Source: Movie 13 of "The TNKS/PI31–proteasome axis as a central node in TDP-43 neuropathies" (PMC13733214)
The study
The authors culture mouse neurons and film proteasomes, the cell's protein-degrading complexes, in axons. They ask whether ALS-linked TDP-43 and the enzyme tankyrase (TNKS) have a role in proteasome activity and transport.

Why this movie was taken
It is one of four movies (13 to 16) of the transgenic plus inhibitor condition; other movies show wild-type or transgenic neurons with DMSO, and wild-type with inhibitor. Primary motor neuron cultures came from E12.5 spinal cord of Prp-TDP-43 A315T mice, which express mutant human TDP-43. They were given 2 µM XAV939, a TNKS inhibitor, for 15 h, then 1 µM MV151 for 1 h, and imaged live at day 6 in culture. Red is MV151, a fluorescent probe that binds active 20S proteasomes. Small blue and yellow marks appear to be software particle tracks; their colour code is not given. Single panel, spinning-disc confocal. The methods give 0.5 s per frame; the printed clock runs 0:00 to 3:00 (read as min:s). Scale bar 15 µm.

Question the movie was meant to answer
Do labelled proteasomes move along axons in these treated neurons, and if so how far, how fast and in which direction?

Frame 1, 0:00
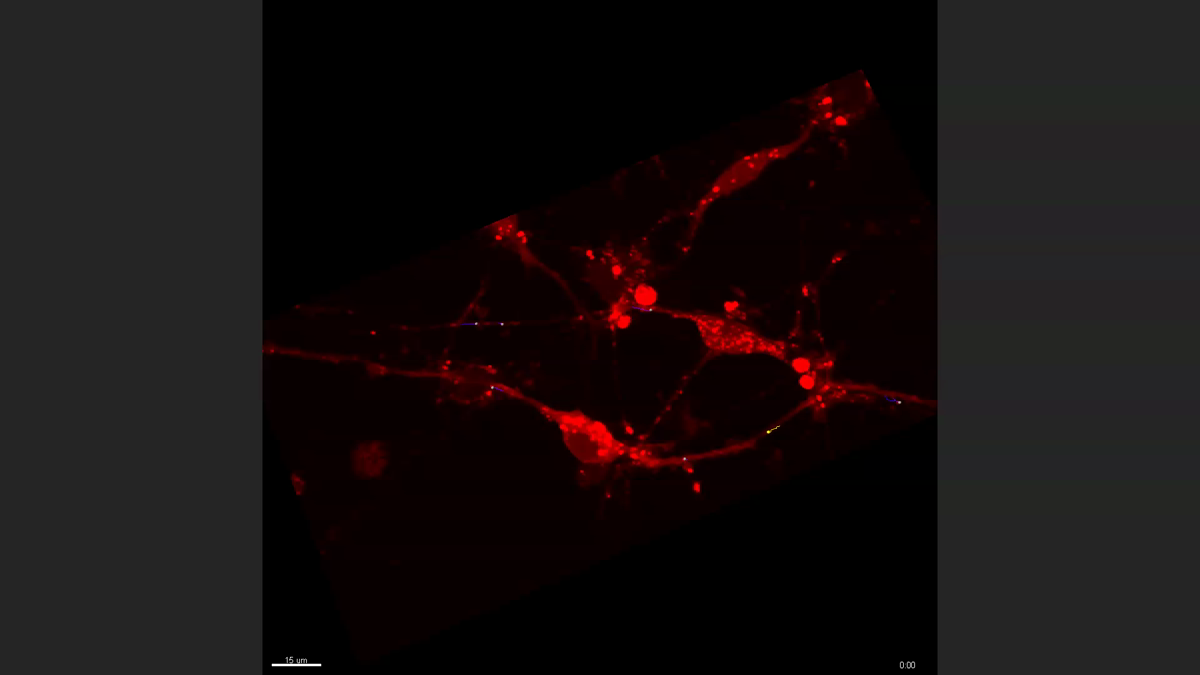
These are mouse spinal motor neurons, whose long axons need protein degradation far from the cell body. Proteasomes are assembled from a barrel-shaped 20S core, often with 19S regulatory caps. In other work they travel along axons with microtubule motors, and the adaptor PI31, a tankyrase substrate, can link them to dynein. The experiment asks whether this traffic runs in neurons carrying mutant TDP-43 when tankyrase is inhibited. MV151 binds the catalytic sites covalently and blocks them, so it reports cores that were active when labelled, not ongoing degradation.

The neurons are now well loaded with probe. Labelled material is densest in the cell bodies, where bright granules crowd the cytoplasm, and in the lowest neuron they border a smoother, dimmer area, probably the nucleus. The neurites carry a diffuse signal, consistent with a soluble pool, plus discrete puncta. Each punctum is probably a cluster or a vesicle carrying proteasomes, though lysosomal uptake of probe is possible. The large bright spheres beside the neurites may be cell debris or aggregated probe. The neurites look continuous, without obvious fragmentation. A few puncta bear short tracks of several micrometres, but one frame cannot show their motion, and direction also requires knowing which neurites are axons and where they originate.

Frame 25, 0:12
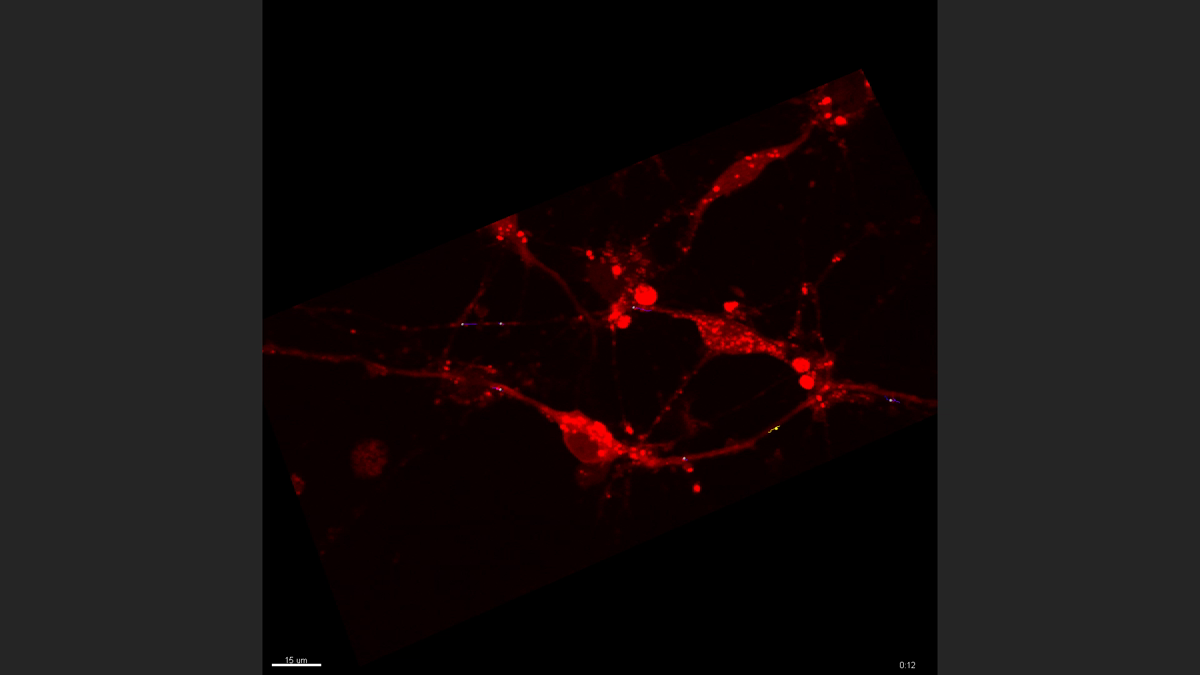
Several proteasome-labelled particles are now travelling along neurites, so transport is running in these inhibitor-treated mutant neurons. On the thin upper neurite, one punctum barely moves at first, then advances steadily about 4 µm, while a neighbour stays in place. Another, beside the large bright sphere, covers about 5 µm away from the granular central cell body. An untracked punctum farther along travels roughly 6 µm. Cell bodies hold still, ruling out drift.

These net speeds, roughly 0.2–0.5 µm/s, and the sustained one-way motion fit microtubule-motor transport better than free diffusion; the stationary puncta may be paused, tethered or docked.

Traffic runs both ways relative to the lowest neuron's body: one punctum approaches it by about 2 µm, while another on its opposite side moves away. If those processes are its own, this suggests dynein- and kinesin-driven runs respectively, but dendrites have mixed microtubule polarity and the motors are unlabelled. Whether tankyrase inhibition changed this traffic requires the DMSO movies.

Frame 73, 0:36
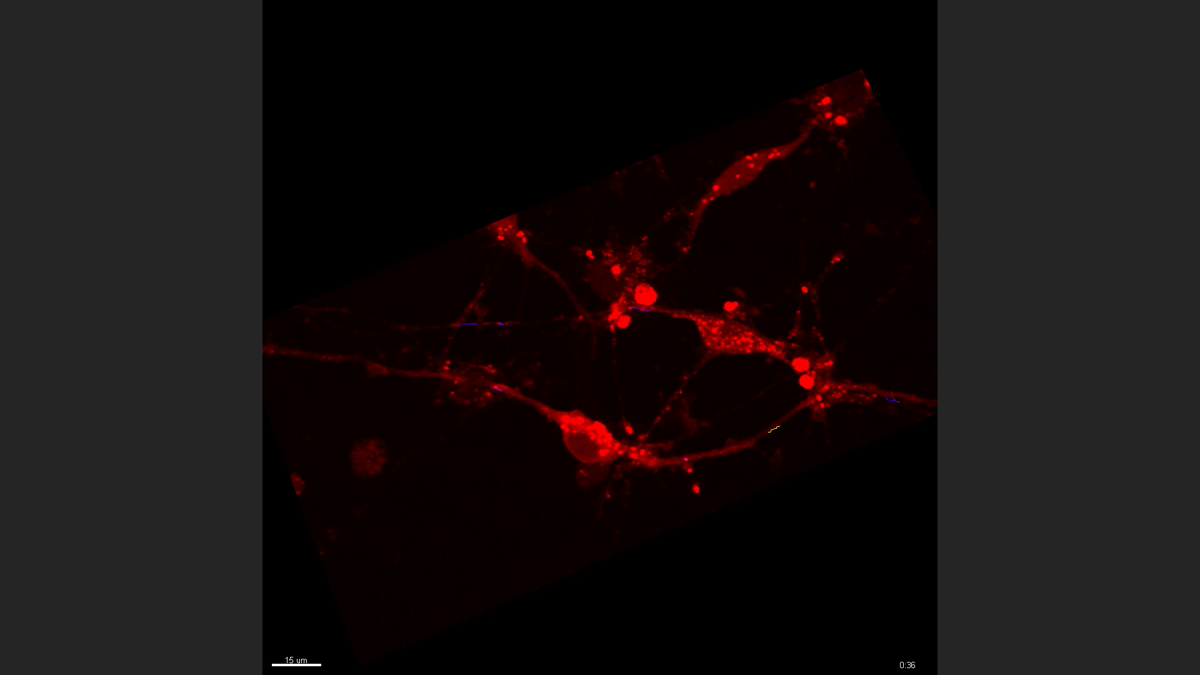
The neurons keep moving proteasome-labelled carriers, although the software markers vanish at about 0:18. On the process leaving the junction beside the central neuron's two large spheres, a carrier travels a further 5 µm toward that junction, then stalls at about 0:34. On the thin process between the spindle-shaped neuron and the cell beside the large sphere, another advances about 4 µm away from the spindle-shaped soma and stops beside a standing punctum. On the thin upper neurite, the carrier tracked earlier slows as it reaches a standing punctum. The untracked one farther along keeps its course: a fainter spot lies about 4 µm ahead at 0:24 and, if it is the same carrier, about 14 µm ahead by 0:36.

Runs of 0.2–0.6 µm/s that end beside standing puncta fit motor transport interrupted by detachment, opposing motors or docking, as known for other axonal cargo. Most bright beads still hold their places, so a moving minority passes through a standing majority. Paused proteasomes could serve local protein turnover, but MV151 has blocked the sites it labels, so their activity cannot be judged here.

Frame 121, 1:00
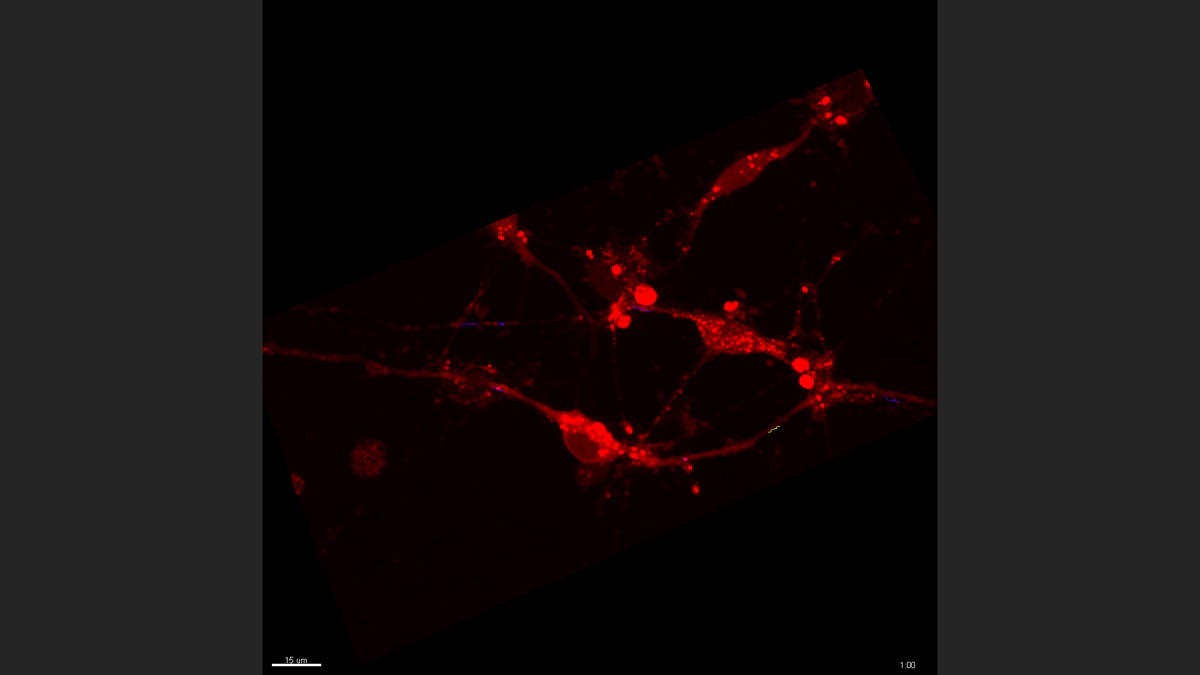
The neurons now show stop-and-go transport in several neurites at once. On the thin upper neurite, one punctum leaves a standing group and advances about 3 µm, while a fainter one nearer the sphere junction covers about 5 µm in the same direction, away from that junction. On another thin neurite near the upper field edge, a broader punctum creeps about 3 µm. The carrier that had been heading for the junction beside the two spheres stays parked within a micrometre, so that standstill is a pause in a carrier already seen to move.

Net speeds near 0.1–0.25 µm/s, held in one direction for 20 seconds or more, are probably motor-driven with pauses too brief to resolve. The beads between the lowest and central neurons and the cluster beside the lowest soma keep their order and spacing, which suggests docking or slow compartments. Free single proteasomes would diffuse too fast and be too faint to follow. The faint neurite signal is dimmer, probably from bleaching or focus, so small carriers are undercounted. The neurites stay continuous.

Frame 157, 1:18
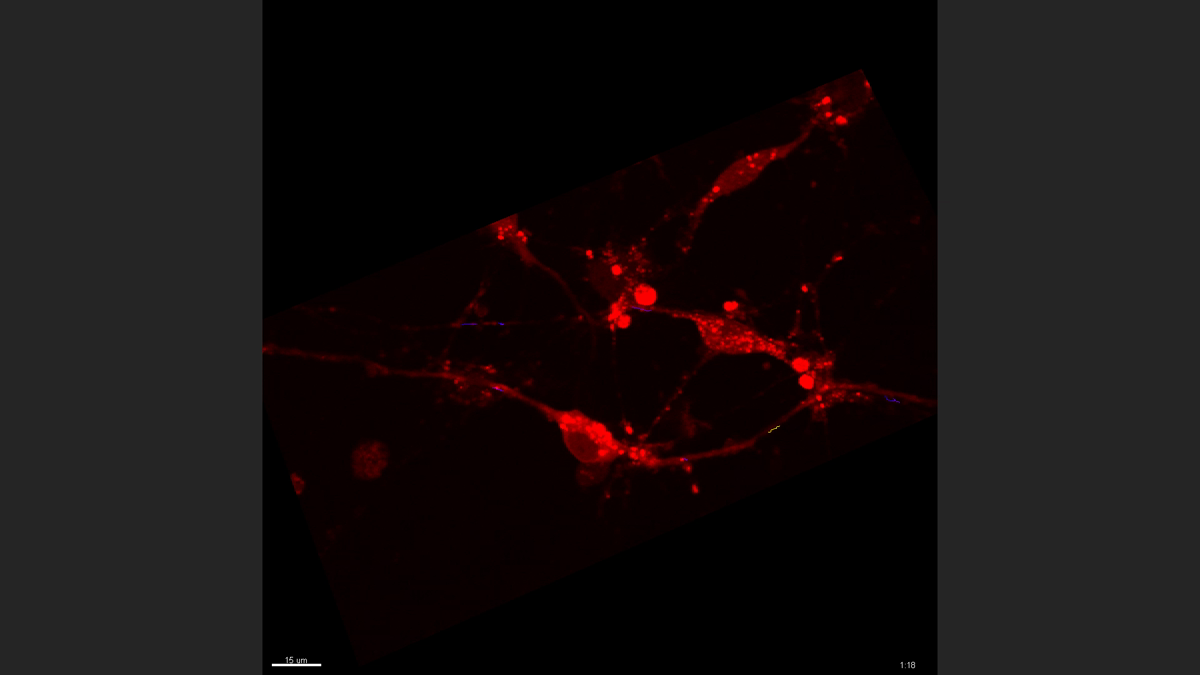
The neurons restart a parked carrier: on the process leaving the junction beside the two large spheres, the punctum that had waited about half a minute sets off again at about 1:06 and covers some 4–5 µm toward the junction at about 0.4 µm/s. A second punctum approaches the same junction from the other side, travelling about 7 µm along the lowest neuron's neurite, away from its soma. The thin upper neurite carries its runner another 4 µm or so away from the sphere junction, and another punctum moves about 2.5 µm along the process leading away from the spindle-shaped soma, on the route used by one before it.

A pause followed by a run in the original direction suggests a carrier that stays attached or re-engages the same kind of motor, rather than one permanently tethered. By contrast, the beads between the lowest and central neurons do not move at all, so paused and long-docked material probably coexist. Thin neurites dim further while cell bodies stay bright, better explained by bleaching or focus than by export, and this hides the smallest carriers.

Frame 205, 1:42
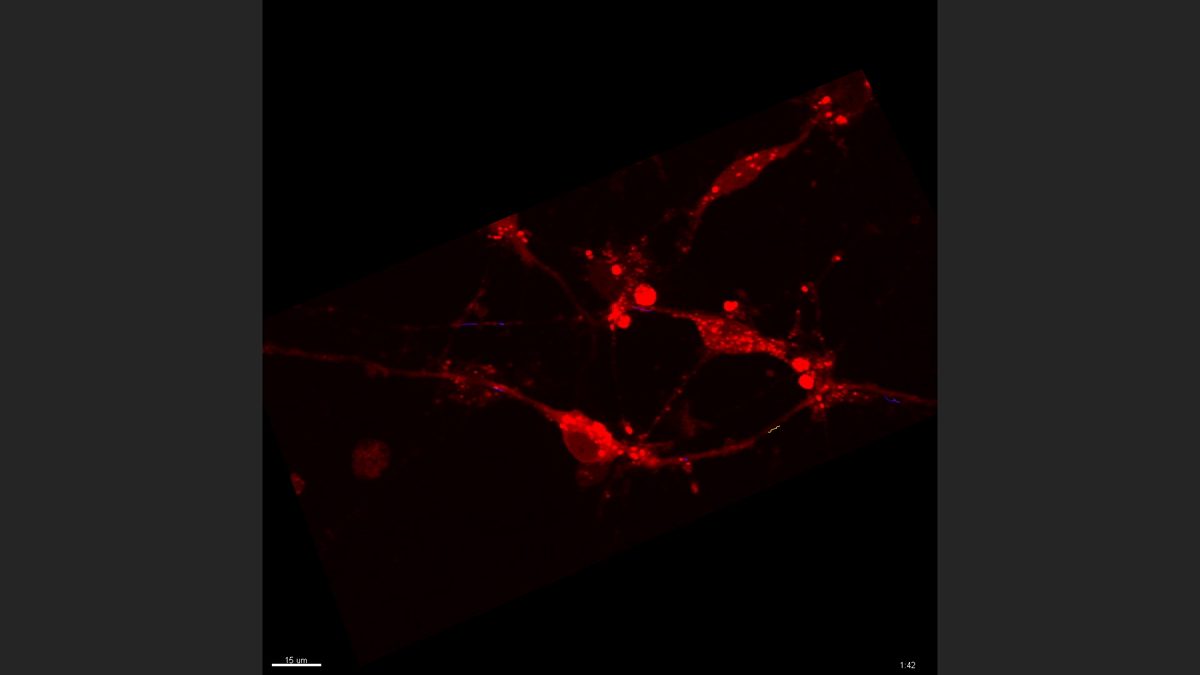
The neurons move carriers in several more neurites. On the process running from the junction toward the upper right, a punctum that had budded from a bright bead and waited runs about 7 µm toward the junction side from about 1:28, at roughly 0.5 µm/s, and merges with label at the branch point. The thin upper neurite's runner advances another 4–5 µm before fading into a standing punctum. The carrier approaching the two large spheres ends its run at about 1:24 and then stays put, so the junction region receives and holds labelled material.

The beads between the lowest and central neurons remain in place, which strengthens the case for docking there. In the spindle-shaped soma, and in the cell at the upper edge, granules shift while the outlines hold still. This is probably local movement of vesicles, perhaps lysosomes or endosomes holding probe, although granules crossing the focal plane would look similar.

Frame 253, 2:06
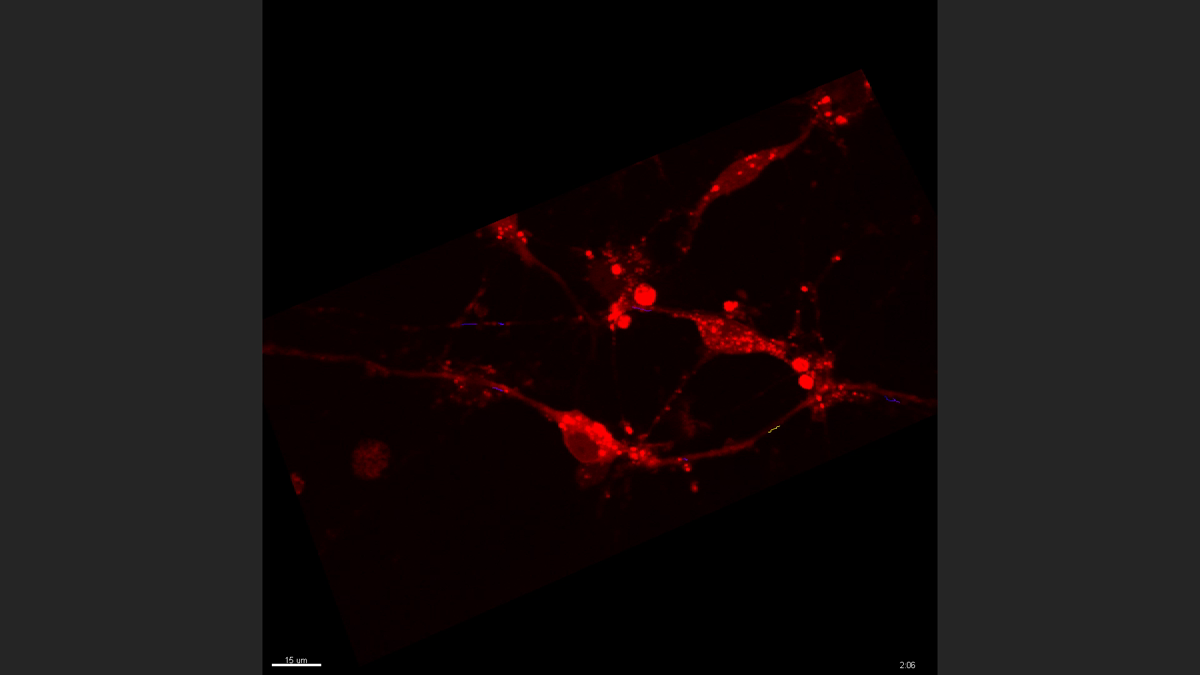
The lowest neuron restarts a long-paused carrier: the bright punctum on its process, tracked at the beginning and then held within about a micrometre for well over a minute, sets off at about 1:46 and moves roughly 3 µm toward the soma at about 0.2 µm/s. On the thin upper neurite a fresh punctum covers about 5 µm away from the sphere junction, then slows sharply among the standing puncta. From the granules at the tapered base of the spindle-shaped soma, a punctum moves about 5 µm out along the process, consistent with delivery from cell body to neurite.

A pause this long, ending in a run of the same direction, means that even minute-scale standstill does not prove permanent docking. The beads between the lowest and central neurons nevertheless keep their arrangement. On the short side process below the lowest neuron's neurite, puncta brighten and fade nearly in place, better explained by focus or movement of the process than by transport. The neurites stay continuous, with no sign of acute degeneration.

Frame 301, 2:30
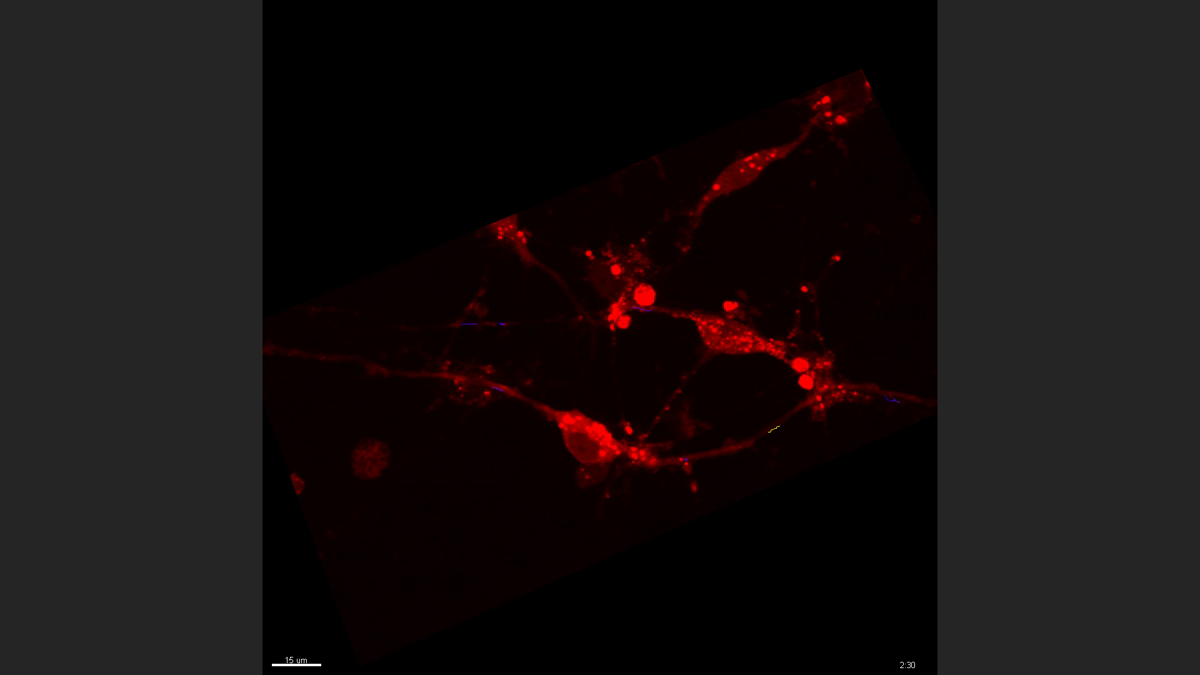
The neurons now send a carrier outward along the process that leaves the junction beside the two large spheres: a punctum emerges from the junction's bright label and runs about 5 µm away from it in roughly 8 seconds, near 0.7 µm/s, before it is lost at about 2:30. An earlier carrier entered this same process moving inward, so traffic runs both ways here, either on mixed microtubule tracks, with opposing motors, or in separate neurites bundled together.

On the lowest neuron's process, the restarted punctum moves a further 2–3 µm toward the soma, then fades at about 2:20, probably by leaving focus or joining the brighter label. The thin upper neurite still carries a faint punctum slowly away from the sphere junction, about 2 µm in this interval. The beads between the lowest and central neurons hold their arrangement throughout, so their standstill contrasts with carriers moving nearby under the same treatment and label. That argues against a general loss of transport and for local docking or slow compartments.

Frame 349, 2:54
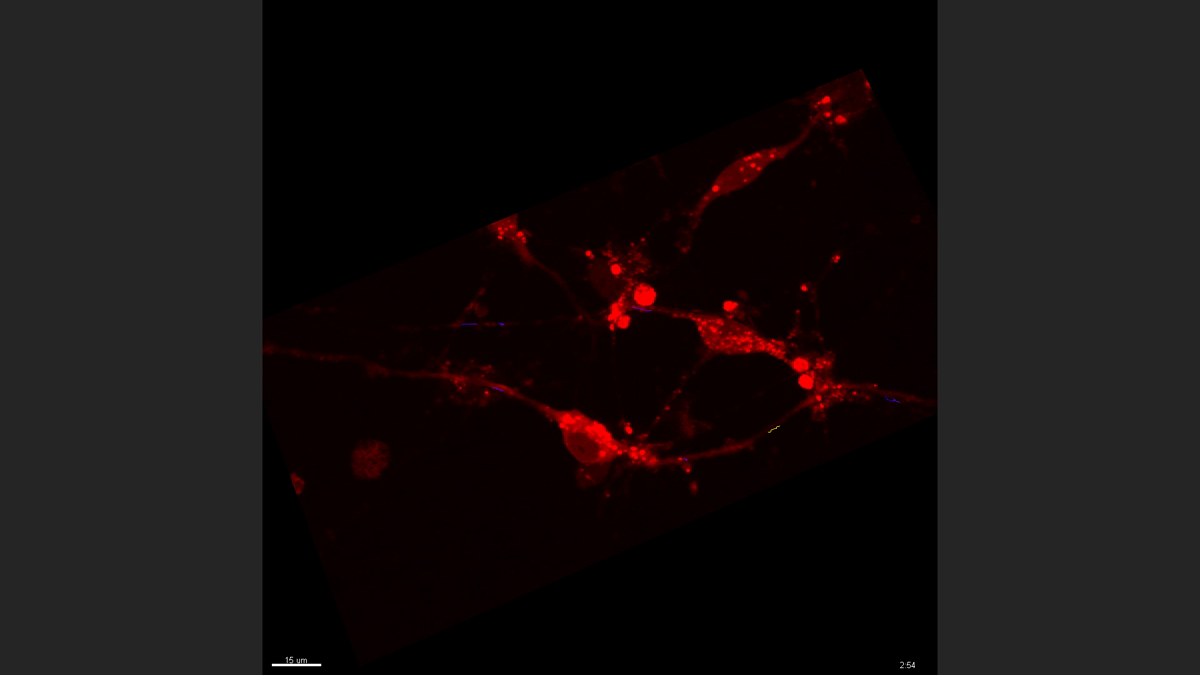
The neurons repeat the outward run: at about 2:48 another labelled punctum appears along the process leaving the junction beside the two spheres and travels some 4 µm away from it in about 6 seconds, near 0.8 µm/s, on the same course as the carrier before it. On the thin upper neurite, movement is slower, with one faint punctum drifting about 2–3 µm away from the sphere junction while others stand still. The carrier that arrived earlier at the junction remains parked, and the beads between the lowest and central neurons keep their places.

Taken together, these treated mutant neurons keep moving labelled proteasomes through the recording, in runs of several micrometres broken by pauses from seconds to more than a minute, beside a larger population that hardly moves. The recurring runs at 0.2–0.8 µm/s are probably motor-driven. Dimming of thin neurites and unmarked axon polarity leave the mobile fraction and the anterograde–retrograde balance unsettled, and any tankyrase effect needs the DMSO comparison.

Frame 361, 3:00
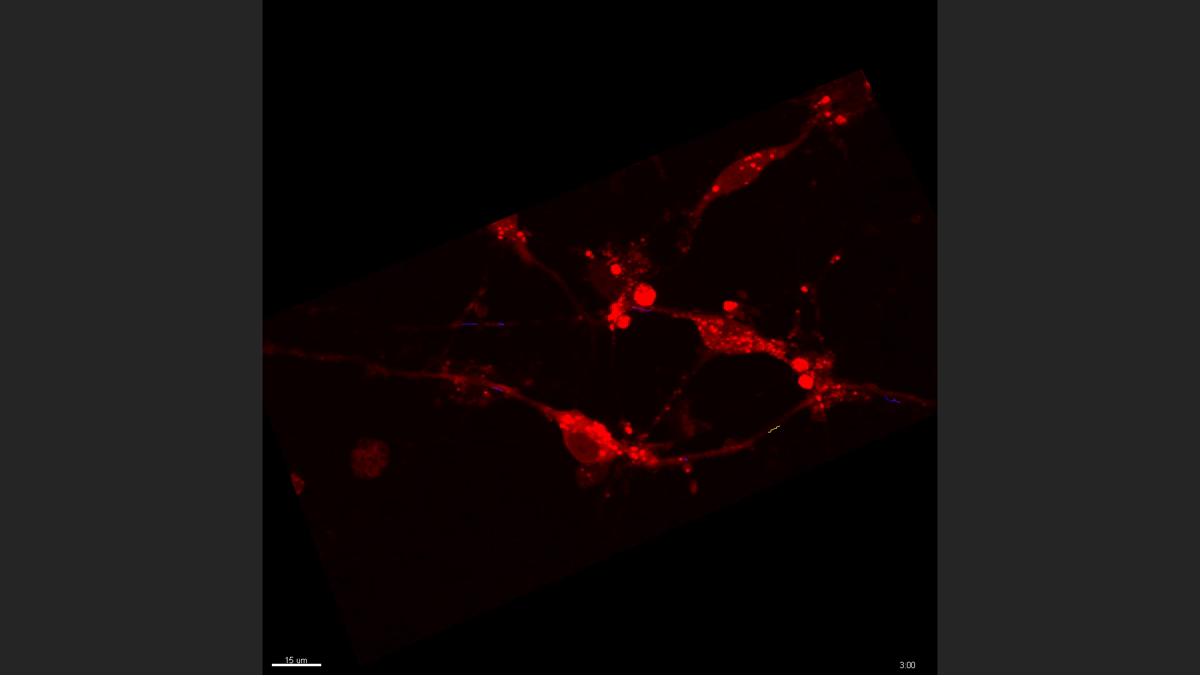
The neurons are still moving labelled proteasomes as the recording ends. On the process leaving the junction beside the two large spheres, a faint punctum well beyond the junction travels about 5 µm farther out within these six seconds, near 0.9 µm/s, the speed of an active motor-driven run. The brighter punctum that had just run outward stalls nearer the junction and is gone in the last image; it may have moved on or left the focal plane. Both are present together at 2:54, so they are separate carriers and this process probably conducts a series of outward runs. Whether outward means anterograde remains open, because the axon's origin is not marked.

The beads between the lowest and central neurons and the cluster beside the lowest soma keep their arrangement, though so short an interval adds little. Cell outlines and neurite continuity are preserved to the end, so the treated cells show no acute collapse.

